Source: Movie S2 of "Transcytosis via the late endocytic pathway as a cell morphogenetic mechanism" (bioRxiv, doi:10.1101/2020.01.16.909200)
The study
The authors film terminal cells of the tracheal (airway) system in living Drosophila embryos. Each cell extends a branch containing a subcellular tube. The tube is lined by apical plasma membrane; the outer surface of the cell is basal plasma membrane and carries filopodia at the growing end. The study asks how membrane is shared out between these two domains.

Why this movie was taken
It follows an apical polarity protein and a membrane marker live at high time resolution. Both are expressed in tracheal cells with btl-gal4, with no blocking treatment mentioned: Par3::YFP (a protein mainly associated with apical membrane) and CD4::mIFP (a general membrane reporter, enriched in plasma membrane but also on internal membranes). The colours are not labelled; red is probably Par3 and grey probably CD4. Single panel. The printed clock (mm:ss) runs from 00:00 to 22:47. Scale bar 5 µm. The frame interval and the orientation of the embryo are not stated.

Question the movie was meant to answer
Where are the Par3 and CD4 signals in the cell, do they overlap, and how do their positions change over time?

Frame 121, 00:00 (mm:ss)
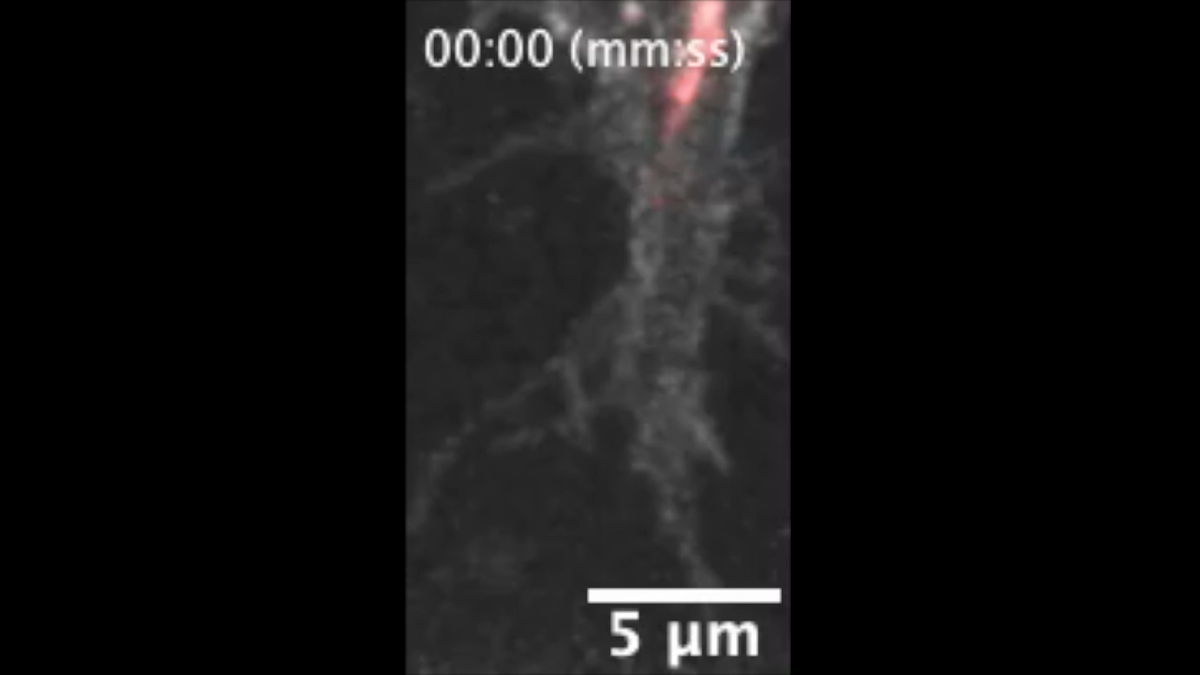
A tracheal terminal cell is building an airway inside itself: as its branch crawls outward, a membrane tube grows within the cytoplasm behind the tip. Apical membrane lines the lumen, while basal membrane wraps the branch and forms the filopodia. In other work, crosstalk between microtubules and actin extends and guides this lumen (PMC7661041), and secretory and endocytic traffic probably supply and redistribute membrane. Both domains must expand together, so the question is how membrane reaches each one. The movie's own title card identifies the strong, confined signal as Par3, which reports apical identity, and the other as CD4, which reports plasma membrane plus internal membranes.

At the start, the cell is already polarised and mid-extension. Par3 is concentrated in a tapering rod along the branch's core, presumably the front of the subcellular tube, ending roughly 8 µm behind the end of the branch body. CD4 outlines both flanks of the branch and the filopodia reaching sideways and forward, and it also fills the interior with a mottled texture, probably vesicles or ER. About 1.5–2 µm ahead of the rod lies a faint Par3 patch amid CD4 signal. It could be apical material in transit, a thin piece of tube or noise; one frame cannot tell.

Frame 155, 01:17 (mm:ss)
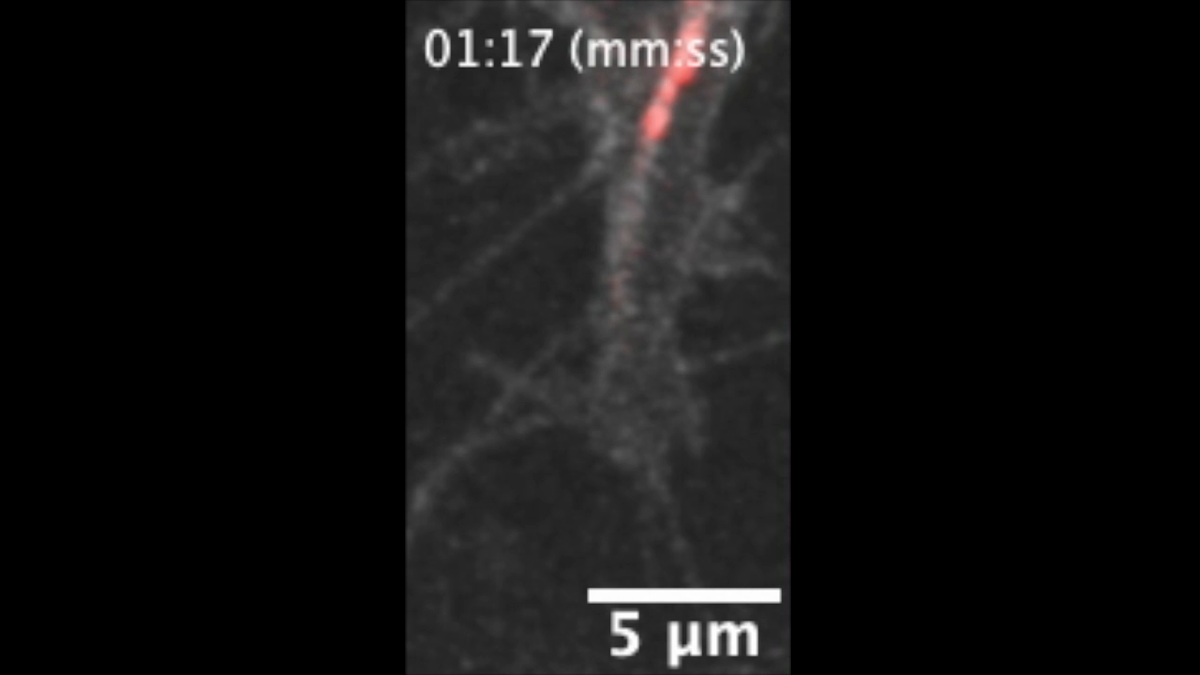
The cell appears to be placing apical material ahead of the main tube while that tube's front stays put. The Par3 rod ends at nearly the same level along the branch, but faint Par3 recurs about 4 µm beyond it from 00:25, is clearest at 00:51, and by 01:00 lies in a broken line joining that region to the rod. This repetition makes pure noise less likely. At 01:17 the weak Par3 overlaps a dense CD4 strip continuing from the rod's tip, so membrane and apical protein share one track. The track could be a thin, immature tube extension, or vesicles lined up along a cytoskeletal path; single puncta cannot be followed well enough to show transport or its direction.

Meanwhile the basal surface remodels quickly: a long, straight filopodium becomes distinct on one flank and protrusions on the other rearrange, without clear net advance of the branch body. Filopodial exploration thus outpaces elongation of either the branch or the strongly Par3-positive tube over this minute.

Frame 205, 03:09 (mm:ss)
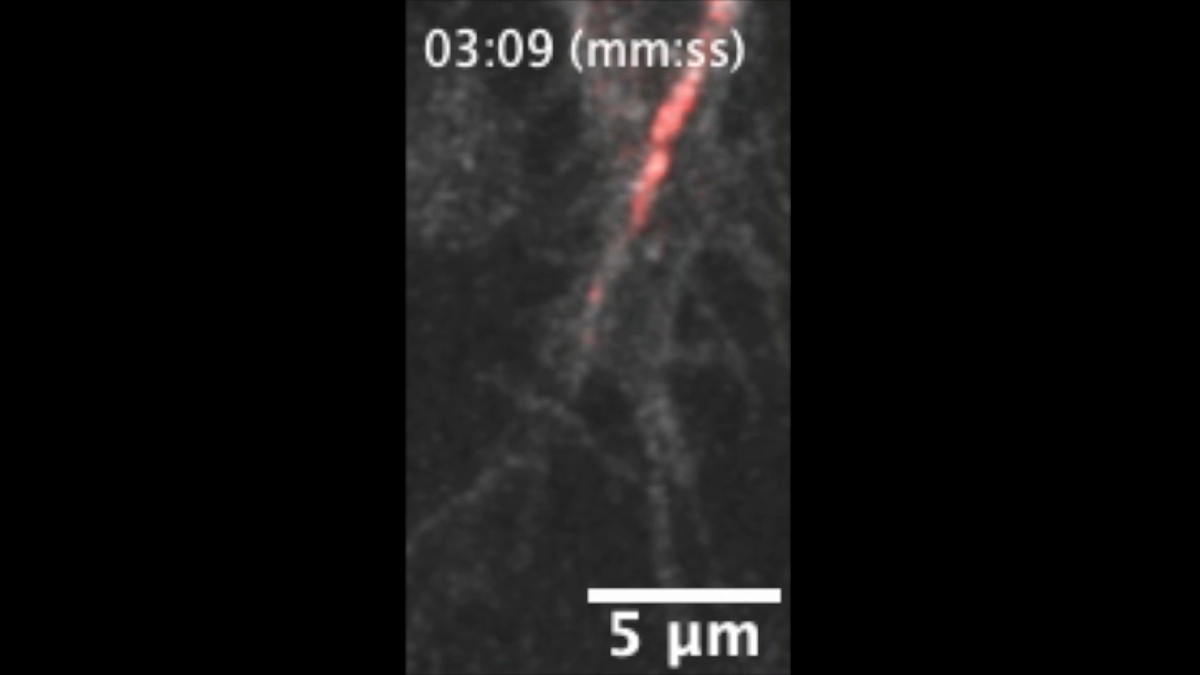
The cell now extends its strongly Par3-positive apical domain along the track that was already marked ahead of it. The rod's front barely moves until 01:51, gains most of its ground by about 02:34, then creeps on, for a total of roughly 2–2.5 µm. Meanwhile a compact Par3 spot persists from 01:34 at the far part of the CD4-rich strip and changes position little, so the gap shrinks from about 3.5 to 2 µm. Drift of the whole embryo would not close that gap. By 03:09 there are two weak spots on a thin CD4 thread. Persistence favours a thin nascent tube, or apical membrane held on a cytoskeletal track, over passing vesicles. Par3 may be loading onto membrane already there, or the tube may be widening into it; the lumen is not labelled.

The basal front reorganises into two arms, with a gap opening between them from about 02:17, and the Par3 track points into only one. Some of the lost CD4 between the arms could reflect a focus shift.

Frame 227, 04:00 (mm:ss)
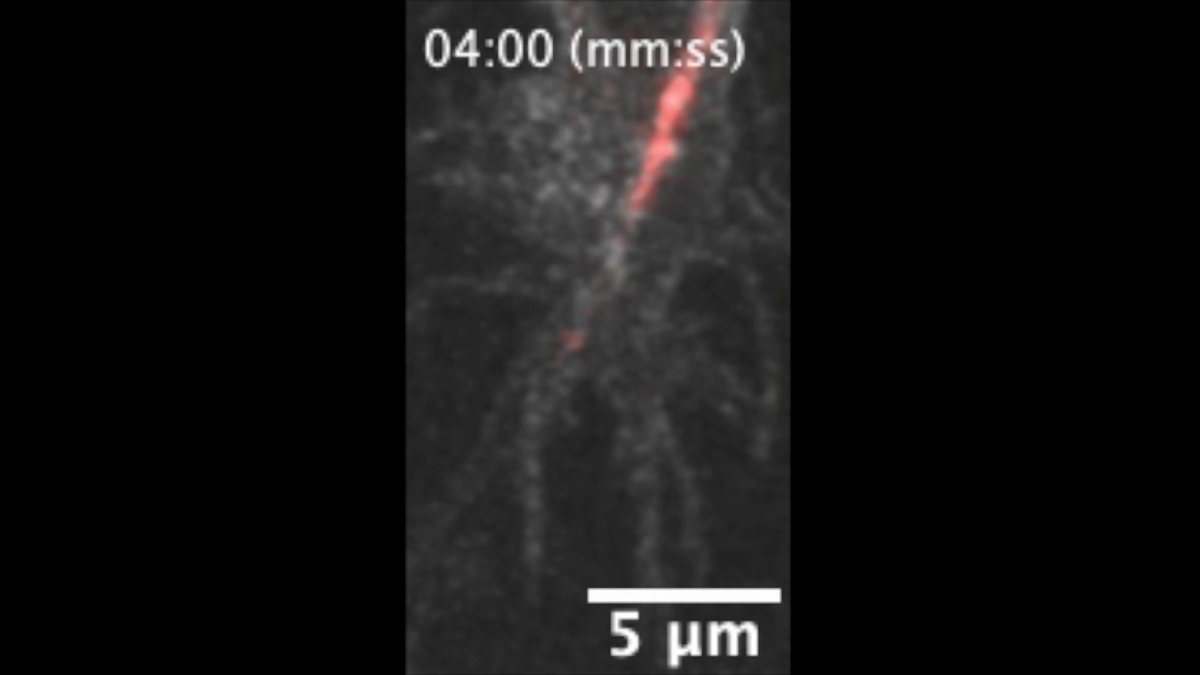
The cell holds its apical front roughly in place over these 50 s, even edging it back. The Par3 rod first tapers about 0.5–1 µm farther, until about 03:26, then shortens to finish roughly 0.5 µm behind its starting point. The weak distal Par3 stays near the fork, varying by about half a micron, while the spot between it and the rod is lost, so the gap reopens. The forward creep at 03:09 was therefore not steady.

CD4 still bridges that gap: a bright spot caps the rod at 03:43, and a CD4-rich strip lies ahead of it from 03:52. Membrane thus remains where Par3 is sparse, which suits a thin, immature tube or vesicles gathering there for delivery; a small focus shift could mimic the Par3 loss. CD4 puncta beside the rod appear successively nearer the tip, possibly vesicle traffic, though their identity is uncertain.

On the flank beside the tube, a broad, granular CD4-rich and Par3-poor area, first seen at 03:09, closes on the branch and by 04:00 abuts it. It is probably a spreading basal sheet or cytoplasm entering focus. The basal fork persists and filopodia from the Par3-side arm reorganise, one becoming long and straight, so basal exploration continues during the apical pause.

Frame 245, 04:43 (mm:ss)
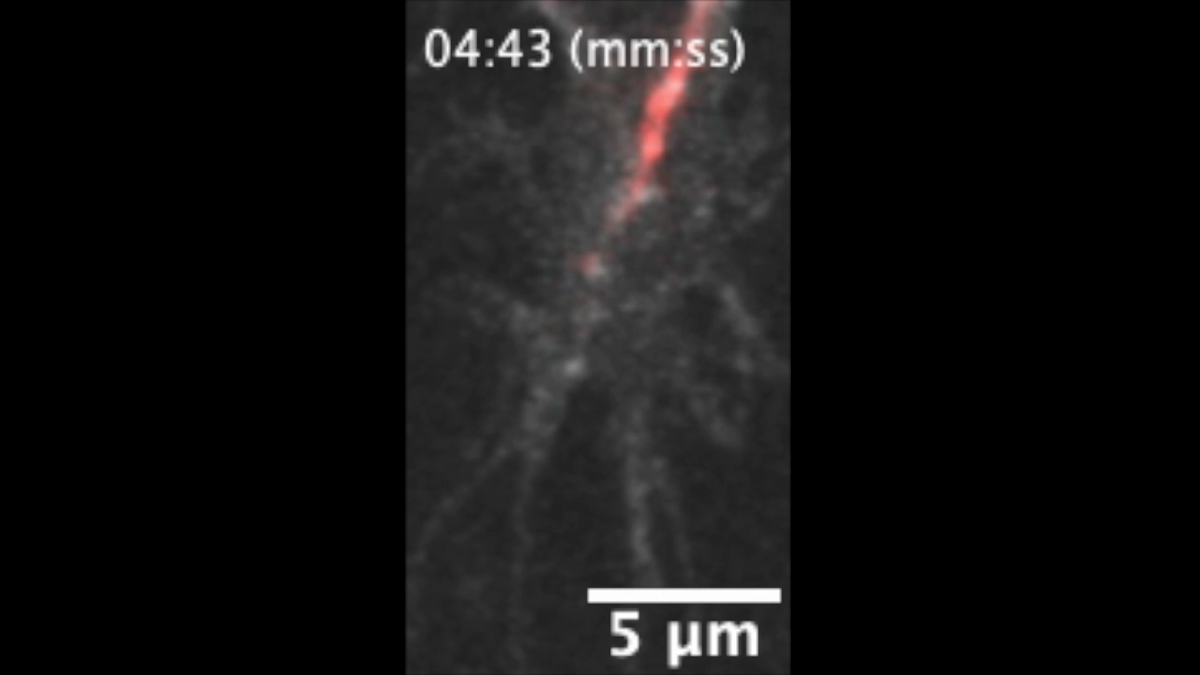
The cell brings its distal apical material and its main tube closer together, entirely from the distal side. The strong Par3 domain ends about where it began, after a thin taper that reaches roughly 0.5 µm farther at 04:09–04:18 and is withdrawn by 04:35. The weak Par3 spot near the fork instead appears progressively nearer to it after 04:09, by roughly 2 µm overall, and most quickly around 04:26–04:35. By 04:35 a faint Par3 thread links the two, and at 04:43 the spot overlaps a CD4 punctum just over 1 µm ahead of the taper.

Retrograde movement of a vesicle or recoil of a thin tube could explain this, as could Par3 redistributing along membrane already there. This mobility weakens my earlier case for a stably held distal tube.

From 04:18 a CD4-rich, Par3-poor patch sits in the crotch of the fork and remains as the Par3 spot recedes, so general membrane and apical identity separate there. It could be folded basal membrane or internal membrane. Meanwhile the forked basal front persists while its filopodia rearrange.

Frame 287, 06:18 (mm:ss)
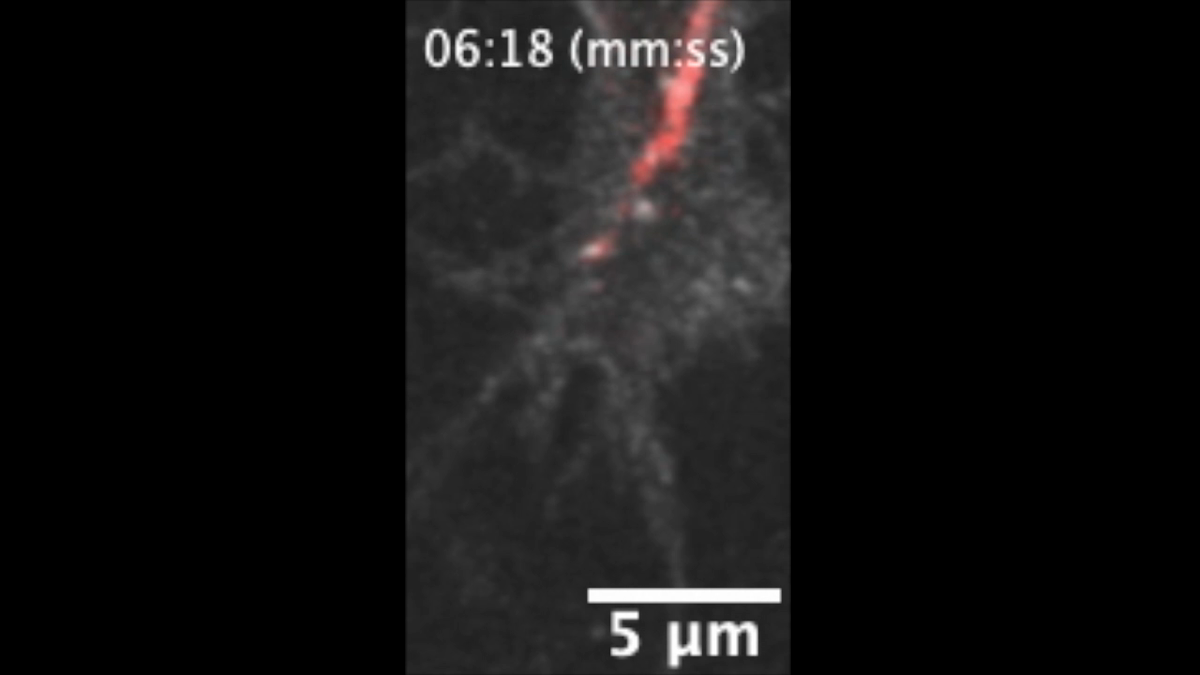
The cell draws its distal apical material back to the tube front, then parts them again, without extending the tube. The distal Par3 spot stays within about half a micron along the branch until 05:26, when it sits at the leading end of a bright CD4 punctum. By 05:44 a tapering Par3 thread nearly joins it to the rod, and at 05:52 Par3 is continuous to a spot about 1 µm nearer the tube than at 05:26, flanked by two CD4 puncta. At 06:18 an elongated, more strongly Par3-positive piece, still overlapping CD4, again lies about 1.5 µm ahead with a weak gap behind it. The rod itself ends about half a micron farther back than at 04:43, while flank filopodia stay nearly level.

Apical carriers docking and leaving along one track would fit, as would a thin tube segment filling unevenly. The rod and track also become kinked, so the tube appears flexible; bending out of focus could create part of the gap. CD4 puncta beside the rod carry little Par3 and may be trafficking vesicles.

On the basal side, the long Par3-side filopodia fade or shorten, while from 05:26 a broad CD4-rich area forms on the opposite flank, probably a protrusion spreading or entering focus.

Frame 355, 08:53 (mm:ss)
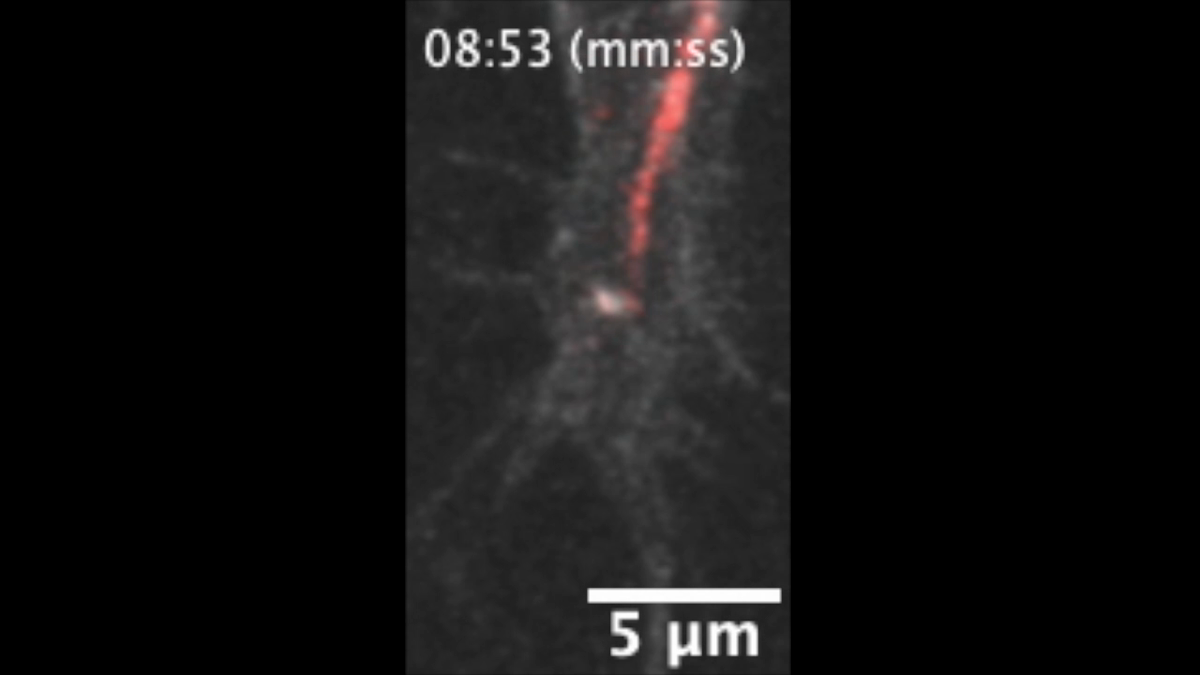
The cell now advances its apical tube while mixed-membrane pieces split and regroup at its front. The strongly Par3-positive tube gains about 2 µm, slowly until 07:35 and mostly afterward, and its kinked end straightens into a thin taper. Flank filopodia shift by no more than about 0.3 µm, so most of this is growth.

The material holding both CD4 and Par3 stays close ahead but changes form: two touching spots at 06:44, a ring or hook about 0.8 µm across at 07:10, two or three separate pieces from 07:18 to 07:44, two pieces about 1 µm apart at 08:10–08:19, and one compact, bright body from 08:27. At 08:01 a Par3 thread runs through this region toward one arm of the fork; by 08:53 the taper reaches the body.

Recurring, rounded pieces make discrete compartments, probably endosomes that cluster or fuse, more likely than the unevenly filled tube segment I considered. A curled tube end is still possible. They could deliver membrane to the tube or take it up; the frames do not show which.

Basally, the broad flank protrusion shrinks after 08:01, leaving a slender filopodium, while CD4-positive cytoplasm fills the fork's base, probably as the branch body advances, though focus may contribute.

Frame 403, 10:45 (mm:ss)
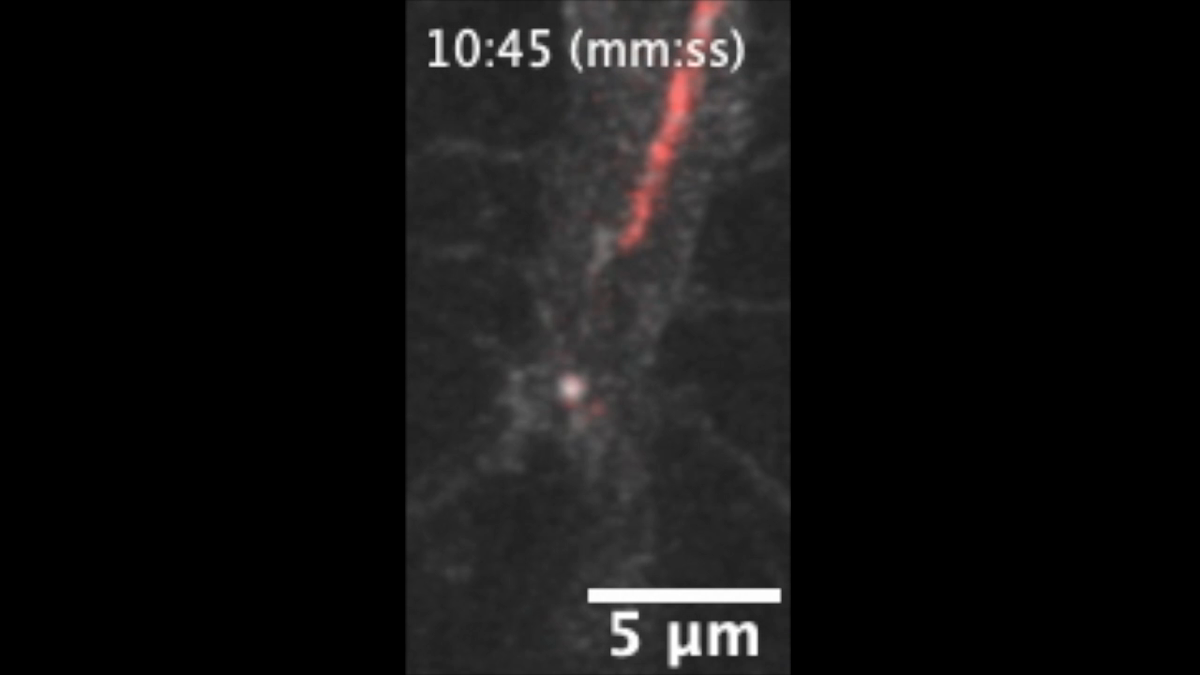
The compact CD4- and Par3-positive body now separates from the tube front and travels toward the fork, so it behaves as a mobile compartment rather than the curled tube end I left open. It first comes back by about 1.5 µm to lie against the end of the Par3 rod at 09:19–09:27, then leads it by a small, slowly growing gap. From 10:10 it speeds up, covering roughly 2 µm between 10:27 and 10:45, most of it in the last 9 s at about 0.2 µm/s, probably by motor transport along the cytoskeleton. The rod's front lies about 0.5 µm back by 09:44, but flank filopodia shift back by 0.5–1 µm over the same time, so the whole branch is displaced and the tube neither shortens nor grows along with the body.

By 10:45 the body is round and lies at the fork's base beside a weaker Par3 spot; weak Par3 has been seen ahead of it since 09:44. A short CD4 strip remains at the rod's tip. The body may be a large late endosome carrying membrane taken from the tube toward the basal front, but contact alone does not show exchange, and neither marker shows its destination.

The basal fork persists while side filopodia appear and rearrange.

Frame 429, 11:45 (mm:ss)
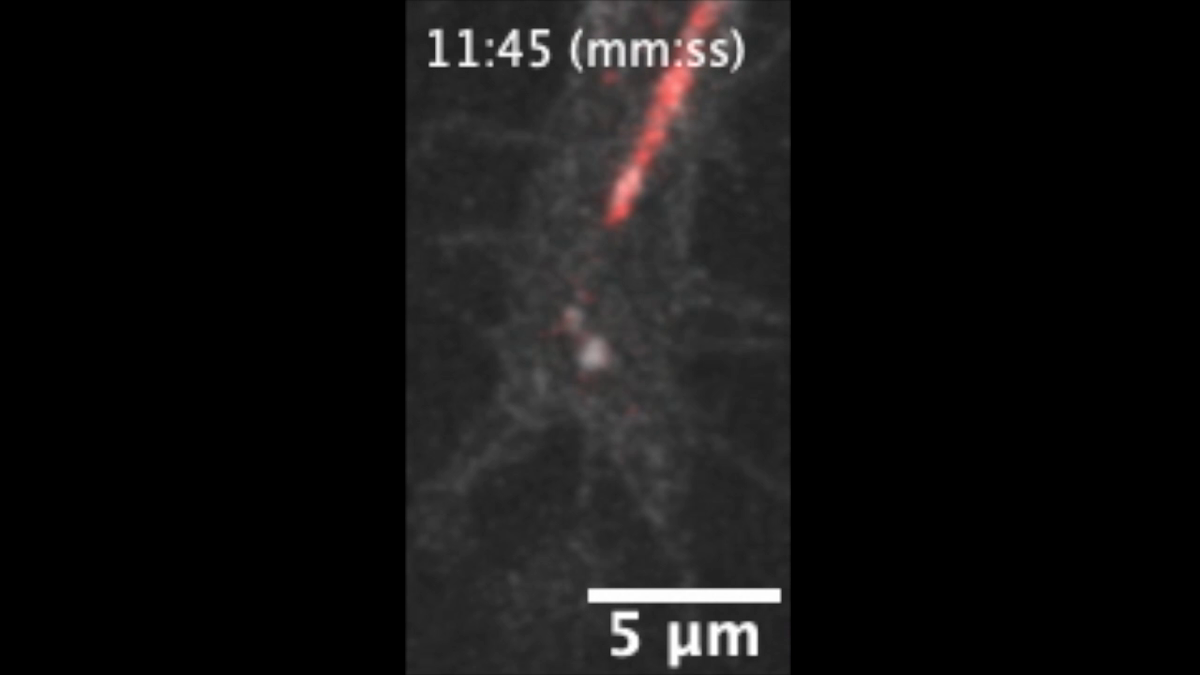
The cell parks the CD4- and Par3-positive body at the fork's base, then draws it back. The body varies little in position until 11:36, and by 11:45 lies about 1 µm nearer the tube, with CD4 prominent and Par3 weak. Stalling and reversal suit a compartment handled by opposing motors or held by actin, and weaken my picture of one-way delivery to the basal front. No merging with the basal surface is visible.

More membrane appears along the same route. CD4 caps the Par3 rod at 10:53, forms a punctum and strip ahead of it at 11:02, and returns at the rod's tip at 11:28. By 11:36 a separate CD4 patch lies about 2.5 µm ahead, and at 11:45 a small body carrying some Par3 sits just behind the larger one. This could be a second carrier from the tube or a fragment of the first body, which had a small CD4 neighbour at 11:19.

The tube front again lies about 0.5 µm farther back, but filopodia on the Par3 side shift back by 0.2–0.5 µm, so much of this is displacement of the branch rather than shortening. Basal filopodia keep rearranging.

